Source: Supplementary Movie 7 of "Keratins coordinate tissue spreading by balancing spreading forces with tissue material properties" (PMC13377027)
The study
The authors film zebrafish embryos during epiboly, when the enveloping cell layer (EVL), a thin surface epithelium, spreads over the large yolk cell. They change keratin levels or pulling forces and examine the tissue.

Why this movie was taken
It compares a control embryo with one in which two type II keratin genes are knocked down. Keratin filaments are built from pairs of type I and type II keratins. Both embryos are Tg(krt18:Krt18-GFP), so green shows GFP-tagged keratin 18, a type I keratin. Left, "Control MO": 2 ng control morpholino. Right, "Keratin MO": 1 ng keratin 4 plus 1 ng keratin 8 morpholino. Both were injected at the one-cell stage. Lateral view. The printed clock runs from 04:30:00 to 08:20:00 (hours post fertilisation). The legend gives 10 min per frame, but 45 frames over this span suggest about 5 min. Scale bar 25 µm according to the legend.

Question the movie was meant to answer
How do the amount and arrangement of Krt18-GFP in EVL cells compare between the two embryos over time?

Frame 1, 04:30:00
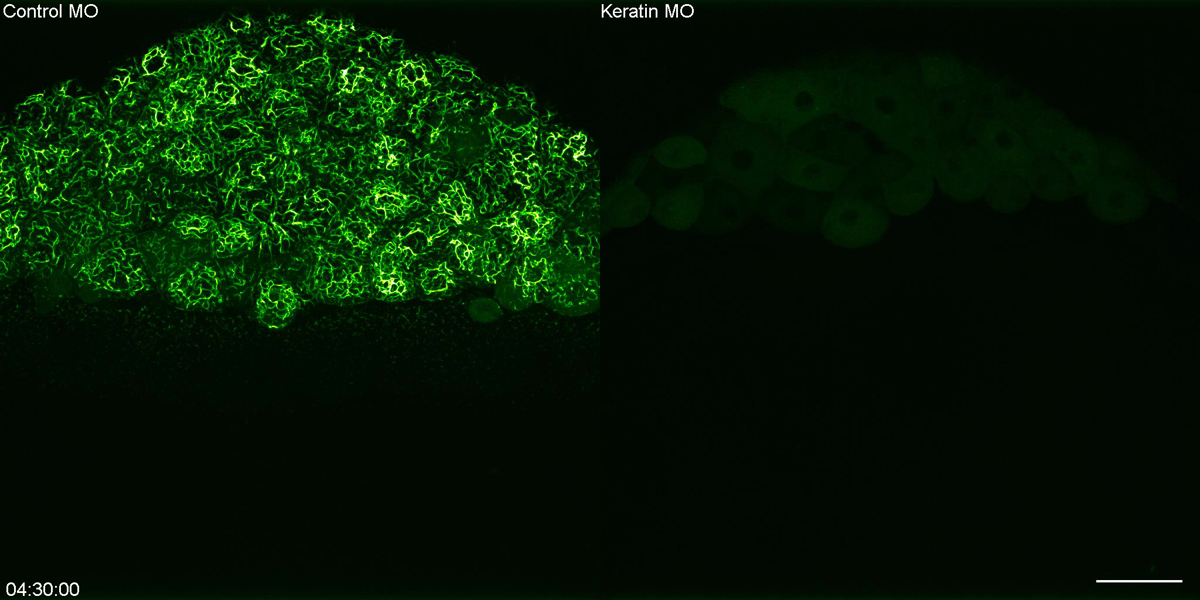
The EVL is a one-cell-thick epithelium capping the embryo. Beneath it lie the deep cells, and its margin is attached to the yolk syncytial layer, the nucleated outer zone of the yolk cell. In other work, early EVL spreading begins when the tissue's surface tension falls, and only from about 6 hpf does a contractile actomyosin ring in the yolk syncytial layer tow the margin vegetally (PMC8034978). Keratin filaments, linked between cells by desmosomes, help epithelia bear such load. Keratins polymerise only as type I/type II pairs, so removing Krt4 and Krt8 tests what Krt18-GFP can build without those partners.

At 4.5 hpf the EVL margin is still high on the yolk in both embryos. Control cells already hold a dense mesh of wavy filaments, in many cells thickened into a basket around the nucleus. A few control cells, at the margin and inside the sheet, have only diffuse signal; they may be dividing, since diffuse keratin rises as mouse embryo cells enter mitosis (PMC4355630), or may simply have little filament yet. Fine specks over the adjacent yolk surface are probably small keratin particles in the yolk cell.

Knockdown cells show only faint, even cytoplasmic Krt18-GFP, about a fifth of the control brightness, around darker nuclei, with an occasional bright spot but no resolvable filaments. This fits unpaired Krt18 staying soluble, and the low level may reflect degradation, as is known for unpaired keratins.

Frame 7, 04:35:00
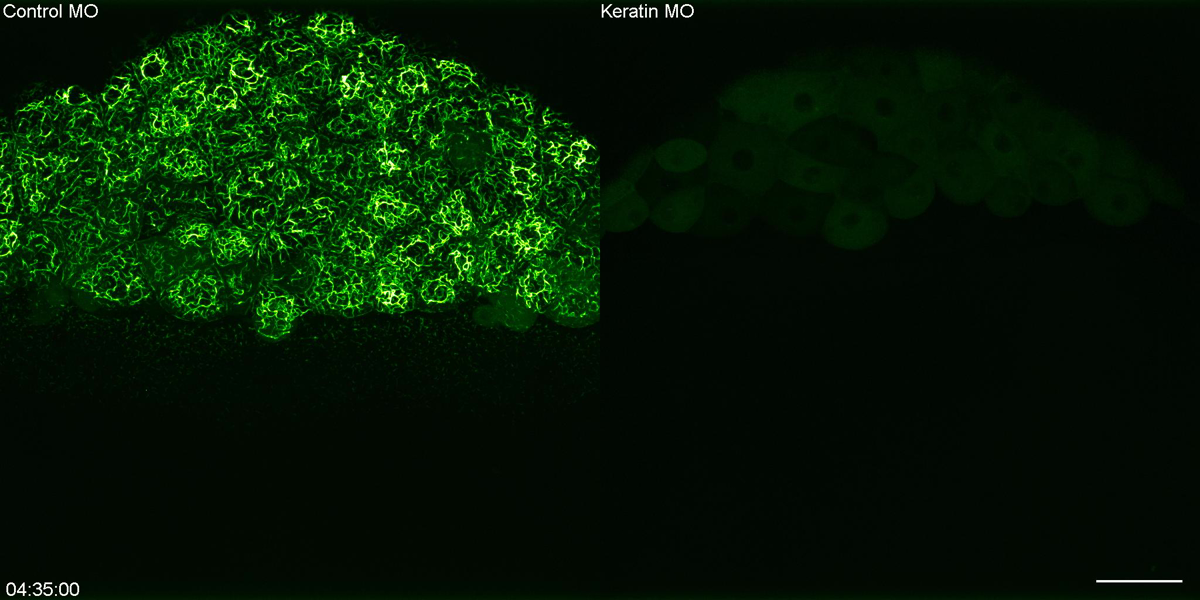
The control EVL has begun a slow advance. Its margin, including the rounded cell protruding from it, has moved about 3 µm over the yolk by the legend's scale, while its upper part has moved about half as far. This suggests slight stretching on top of a shared drift, although a curved embryo also foreshortens movement near its top. By that scale EVL cells here are only about 15-20 µm across, small beside those in the study's other movies, so true distances may be nearer twice these. The filament mesh keeps its layout as it moves, and individual nuclear baskets remain recognisable, so the network is probably bending and being carried along with the cells rather than being rebuilt.

The diffuse control cells have not gained a full mesh. One, well inside the sheet, still holds only scattered specks, while a small round cell at the margin and its neighbour have changed shape and now overlap more. Mitosis remains plausible, but no division is clear.

Knockdown cells still show faint, filament-free Krt18-GFP, and their margin has moved less than 1 µm. That difference is too small and brief to attribute to keratin loss yet.

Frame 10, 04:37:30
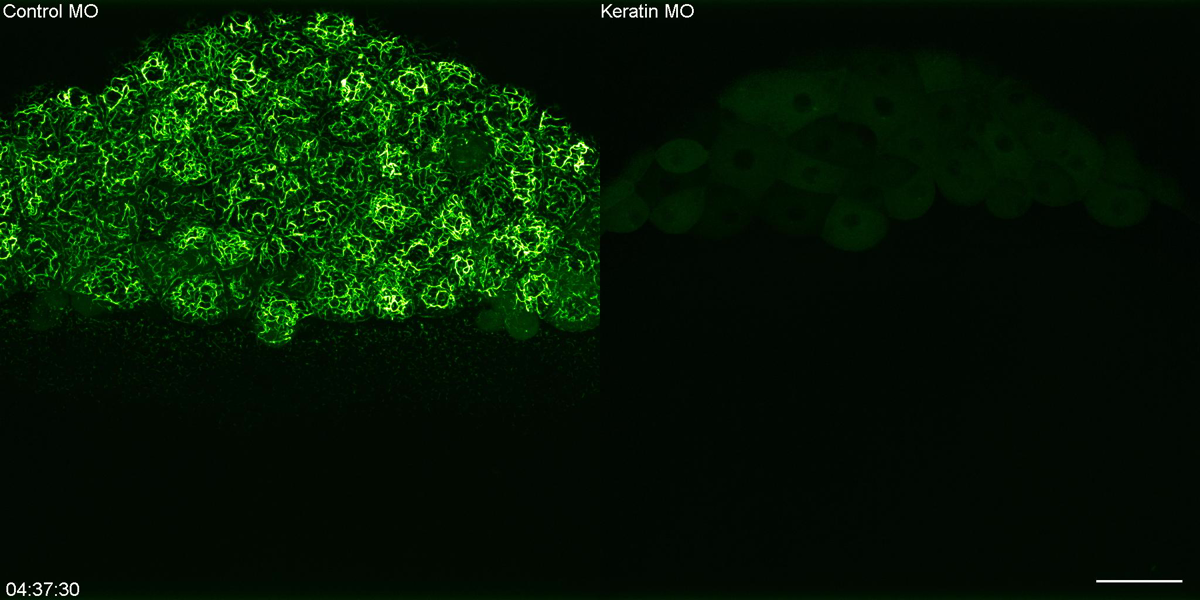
The control EVL keeps stretching slightly over the yolk. Marginal cells and their nuclear keratin baskets move roughly another micrometre vegetally by the legend's scale, and those near the top a little over half as far. That gradient again favours some tissue strain over pure drift, as expected if the sheet is spreading or being drawn from its margin, though curvature could contribute. Individual baskets and neighbouring filaments remain recognisable, so the network is still being carried and bent more than rebuilt.

The diffuse pair at the control margin has resolved into two rounded, filament-poor profiles with a cleft between them. Rounding without a mesh fits cells in or just leaving mitosis, perhaps daughters, but I cannot see a furrow or chromosomes to confirm it. The diffuse cell inside the sheet is unchanged, with only specks and short rods of Krt18-GFP.

Knockdown cells show no filament assembly and almost no margin advance.

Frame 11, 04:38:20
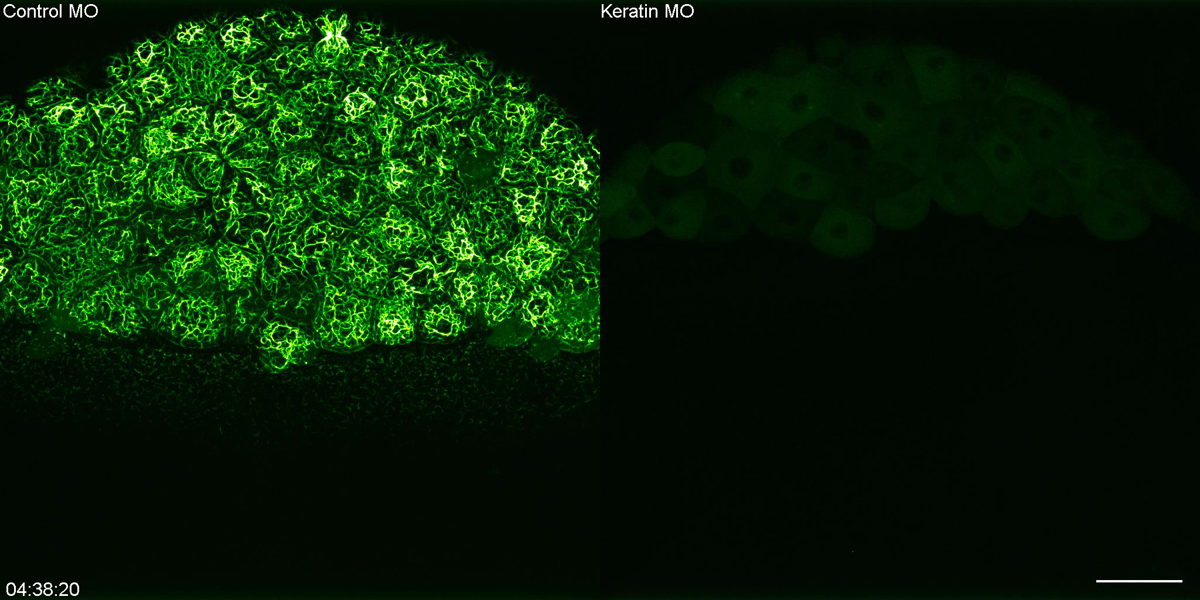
Both embryos have aged more than the printed 50 s between these frames. Control nuclear baskets move about 4 µm near the top and 7 µm at the margin by the legend's scale, knockdown cells about 2 µm, and control Krt18-GFP brightens by roughly a quarter, each far beyond any earlier single step. A shared jump in position and brightness points to unrecorded time rather than an EVL surge, so I would not read a speed from it. Over that gap the control margin still travels further than the upper rows, which leaves some stretch likely.

Bright baskets remain traceable, but the finer mesh has partly rearranged and looks denser, probably through added Krt18-GFP filament. In two places filaments from several cells fan toward a common point, one newly clear. These rosettes may mark shared vertices under local tension, a shrinking cell, or daughters meeting after a division.

Particles over the yolk now resolve as short, curved rods, supporting small filaments in the yolk cell. The diffuse control cells still lack a mesh. Knockdown cells remain filament-free.

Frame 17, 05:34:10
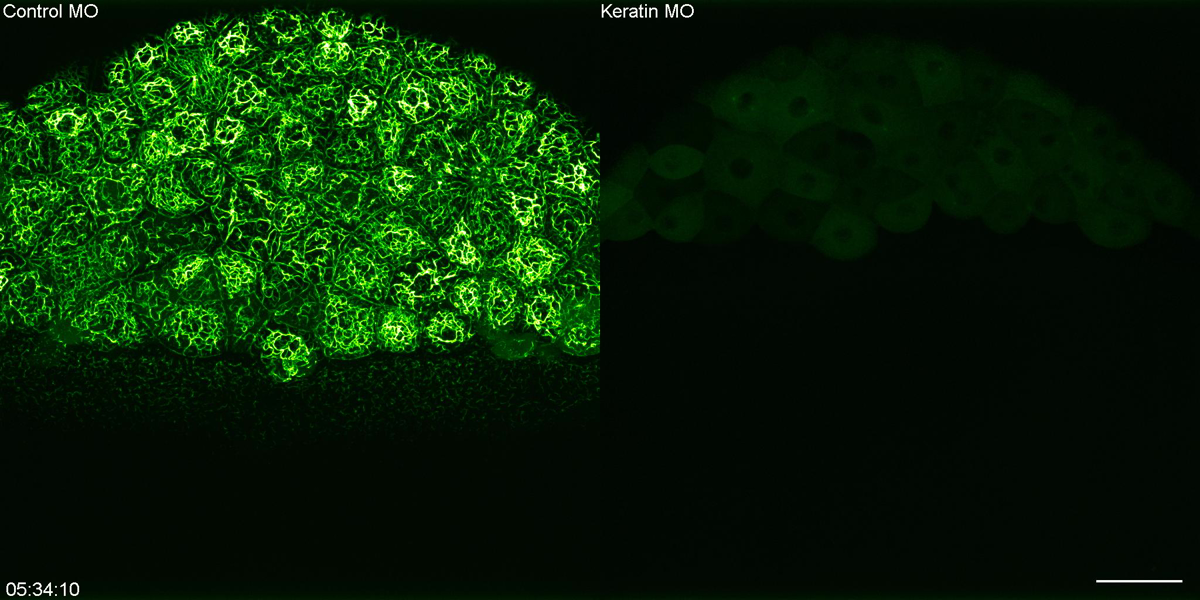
The control EVL is maturing its keratin network while still creeping vegetally. Marginal baskets move about 2 µm by the legend's scale and those near the top about 1 µm, so the earlier gradient persists. Nuclear baskets close into clearer rings, and filament-poor cells behind the protruding marginal cell replace scattered short rods with a fine, connected mesh, suggesting new Krt18-GFP assembly or joining of existing pieces.

The diffuse cell inside the sheet shrinks gradually until filaments radiate around its former position. This supports a shrinking cell as one origin of such rosettes: it is probably constricting or leaving the surface, pulling neighbours' networks inward, though it could be building its own radial mesh.

Knockdown cells stay filament-free and faint and move only about 1 µm. In one, high in the sheet, bright Krt18-GFP spots sit on opposite sides of the nucleus; they may mark separated centrosomes before mitosis, but that is a guess.

The clock leaps 52 minutes at the start of this interval with almost no tissue change, just after the abrupt step in both embryos. The break in the clock is probably printed one frame late, so elapsed time cannot be read from it.

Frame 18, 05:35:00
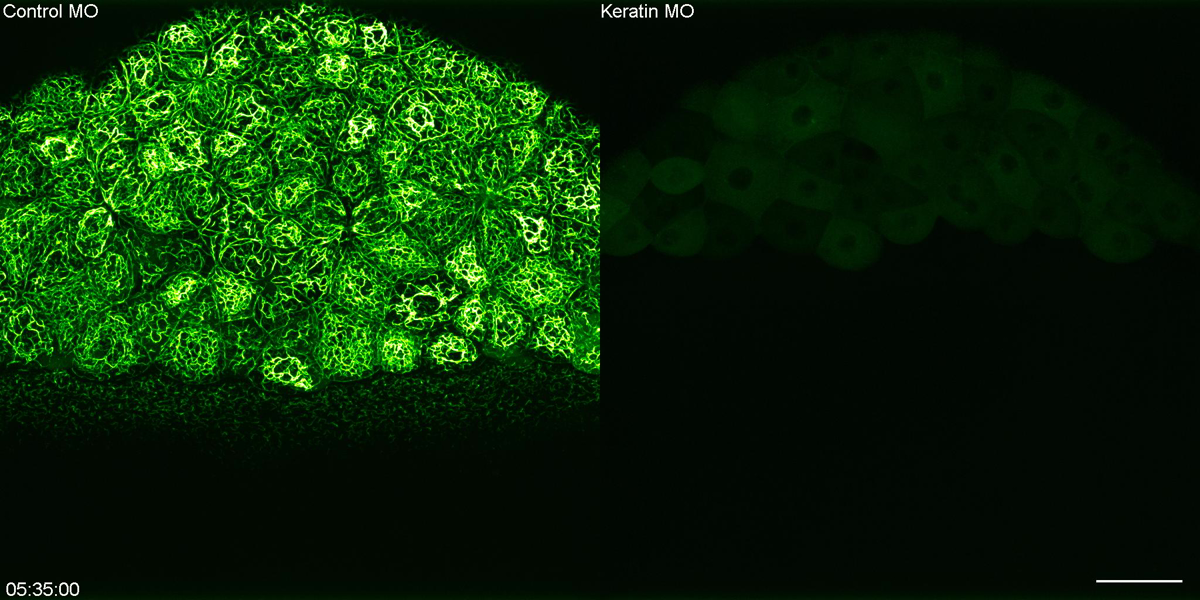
The control EVL is denser in keratin and further over the yolk, again after what looks like unrecorded time: both embryos shift abruptly and brighten together, although the clock adds only 50 s. Marginal baskets have moved about 7 µm by the legend's scale and those near the top about 4 µm, so some stretch is likely, with curvature a possible contributor. Marginal cells catch up with the protruding cell, which flattens along the edge, leaving a smoother front; shared tension along the margin could do this.

Fine filaments now fill more of many control cells, suggesting further Krt18-GFP assembly. A new rosette sits mid-sheet, where two mirror-image lobes face each other across a narrow, filament-free cleft and aim their filaments at it. That symmetry suggests two daughters meeting after a division, though tension at a shared vertex or a shrinking cell remains possible. Keratin rods in the adjacent yolk cell also look denser.

Knockdown cells move about 3 µm and build no filaments. The cell with paired spots has rounded up and its dark nucleus has gone, so soluble Krt18-GFP now fills the whole profile. Nuclear envelope breakdown on entering mitosis explains this best.

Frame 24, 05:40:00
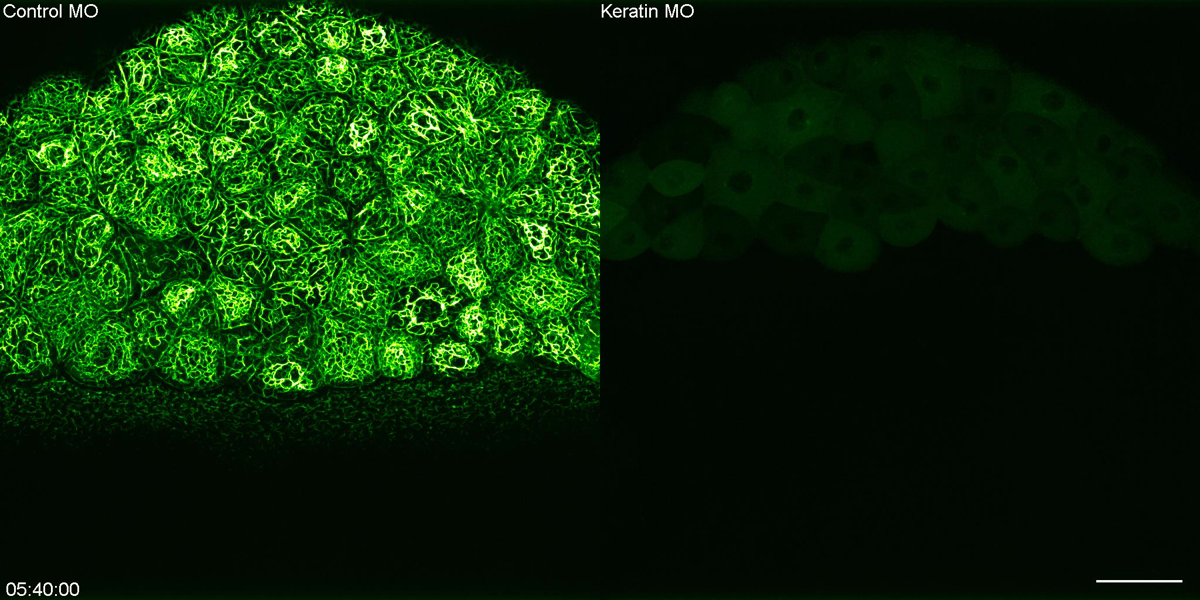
A knockdown EVL cell is dividing. The rounded cell high in the sheet lengthens, pinches in the middle and, by the end of the interval, forms two touching round profiles, so the epithelium carries mitosis through to furrowing without a visible keratin mesh. If the printed 50 s steps hold within this run, furrowing takes a few minutes, a reasonable pace for cytokinesis. Knockdown cells otherwise move about 1 µm and build no filaments.

The control EVL advances about 2 µm at the margin and 1 µm near the top by the legend's scale, so any added stretch is small. The formerly protruding cell barely advances as its neighbours draw level, further smoothing the front. The mid-sheet cleft narrows as filaments in its two lobes stay aimed at it, which fits a junction settling between daughters. One rosette further left loses its bright focus, so the pull there has probably eased.

Late in the interval, filaments bunch into a new bright focus beside a large upper cell, with fans of filament on both sides. A cleavage furrow gathering keratin is a likely cause; local contraction is the alternative. Most baskets persist, so rearrangement is concentrated at such sites.

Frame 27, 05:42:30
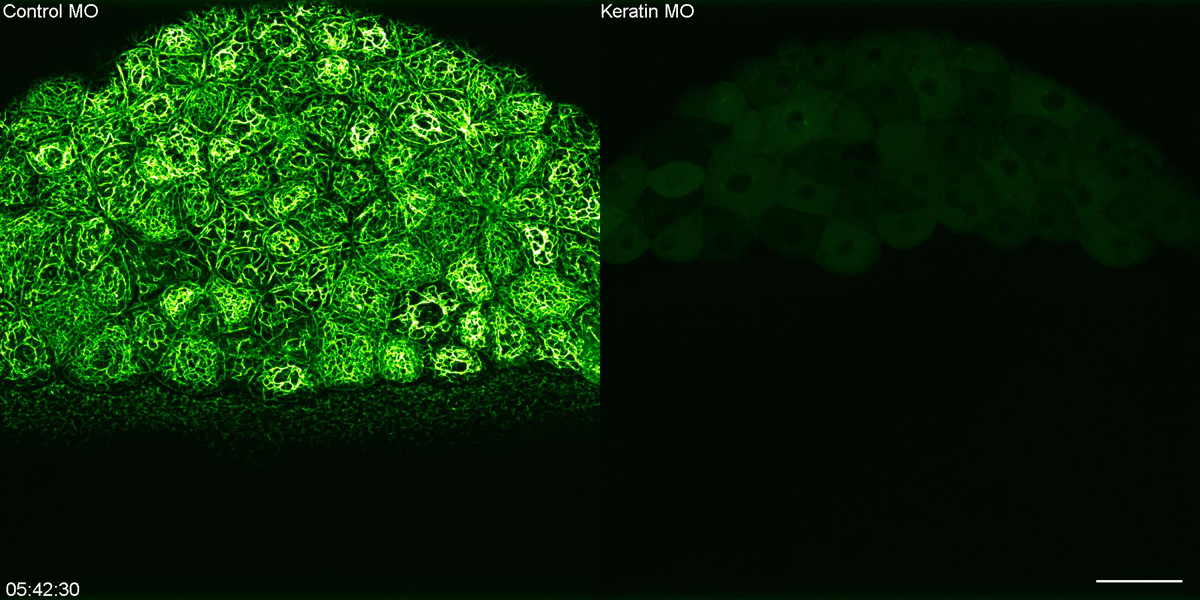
The dividing knockdown EVL cell has completed its furrow: two rounded daughters now sit side by side with a clear notch between them, still without dark nuclei, as expected before nuclear envelopes reform and exclude soluble Krt18-GFP. Neither holds a mesh, and knockdown cells otherwise barely move. Cytokinesis here therefore needs no resolvable keratin network.

The control EVL is in a slow phase, holding its network as it creeps. Marginal nuclear baskets move about 1 µm vegetally by the legend's scale and upper ones less, so any added stretch is small. Most baskets and thick filaments persist. The mid-sheet cleft remains narrow, with filaments in its two lobes still aimed at it.

The bright focus beside the large upper cell tightens, with bundles running into it from both sides like the waist of an hourglass. Keratin drawn into a closing furrow would look like this, so a probable division here keeps its filaments rather than dissolving them, although no chromosomes are marked. The filament-poor cells near the margin keep their short pieces and thin mesh.

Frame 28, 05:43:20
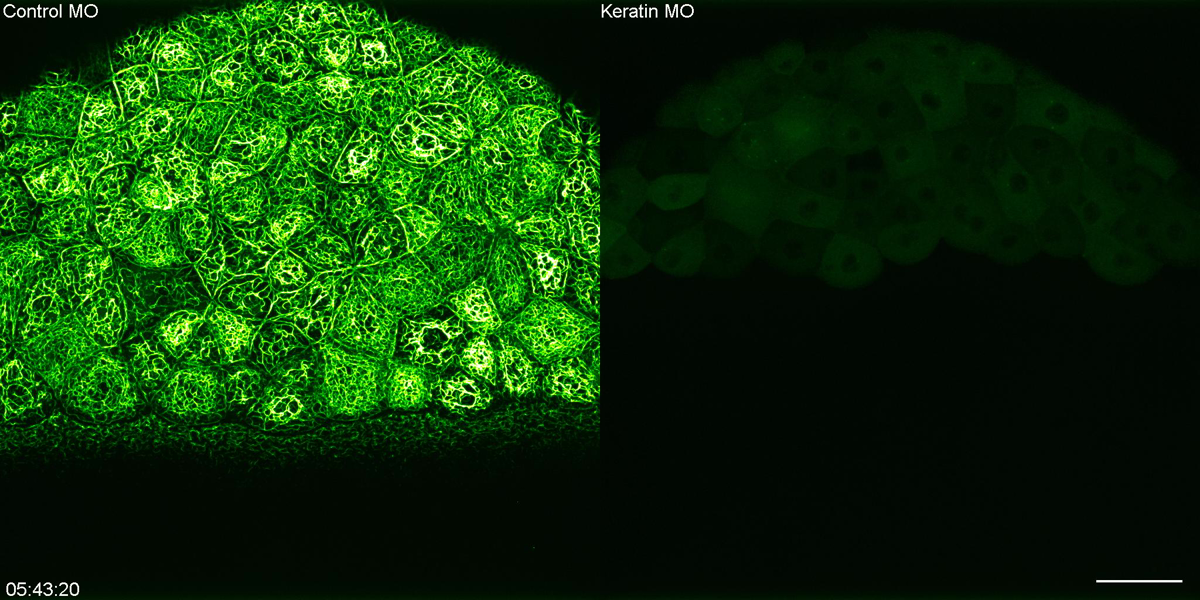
Both embryos again change too much for one 50 s step, in position and brightness alike, so this is another stretch of unrecorded time rather than a surge. Over it, by the legend's scale, control baskets have moved about 9 µm at the margin, 7-8 µm mid-sheet and 5 µm near the top, which suggests stretch in the upper half, although curvature would also shorten movement there.

The mid-sheet cleft has closed to a point between its two lobes, with straighter filaments radiating from it, as expected when two daughters settle around a shared vertex. The hourglass focus beside the large upper cell has opened into a dark point between separate cells, which supports a completed division. Straight keratin bundles newly edge some cells, probably filaments aligning along loaded junctions.

Knockdown cells have moved about 4 µm. The two daughters have flattened and at least one shows a dark nucleus again. Both now carry bright specks, perhaps aggregates or short pieces of Krt18-GFP filament. Two large neighbours have lost their dark nuclei and glow most in the centre, so they have probably entered mitosis. No knockdown cell builds a connected mesh.

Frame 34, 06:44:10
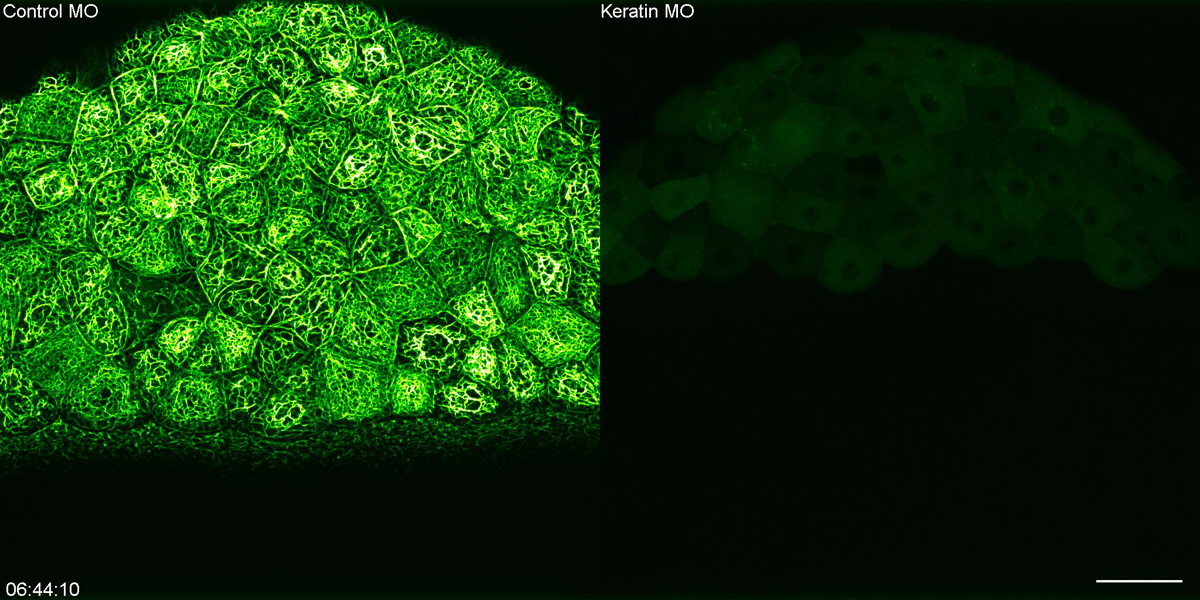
A control EVL cell in the upper rows is undergoing cytokinesis while keeping its keratin. A notch cuts in from one edge, a second faces it, and filaments bunch into a bright hourglass waist between two lobes. The furrow is evidently gathering the network inward, so the cell need not dissolve its filaments to divide, unlike many cells in other systems.

Elsewhere the sheet creeps: marginal baskets move about 2 µm vegetally by the legend's scale and those near the top less than 1 µm. The mid-sheet rosette stays tightly convergent, consistent with a lasting vertex. A fan nearer the right edge loses its focus as two finely meshed cells there become distinctly outlined. The large upper cell becomes more angular, with keratin along straighter edges, probably reflecting redistributed tension. One cell behind the marginal rows keeps only sparse, short filaments throughout, which makes slow assembly likelier than a brief mitosis.

Knockdown cells advance about 1 µm. The two large cells without dark nuclei stay bright and rounded, still apparently in mitosis, while specks in the recent daughters sharpen into short rods. The clock leaps almost an hour early in the interval without a matching tissue change, so elapsed time is uncertain.

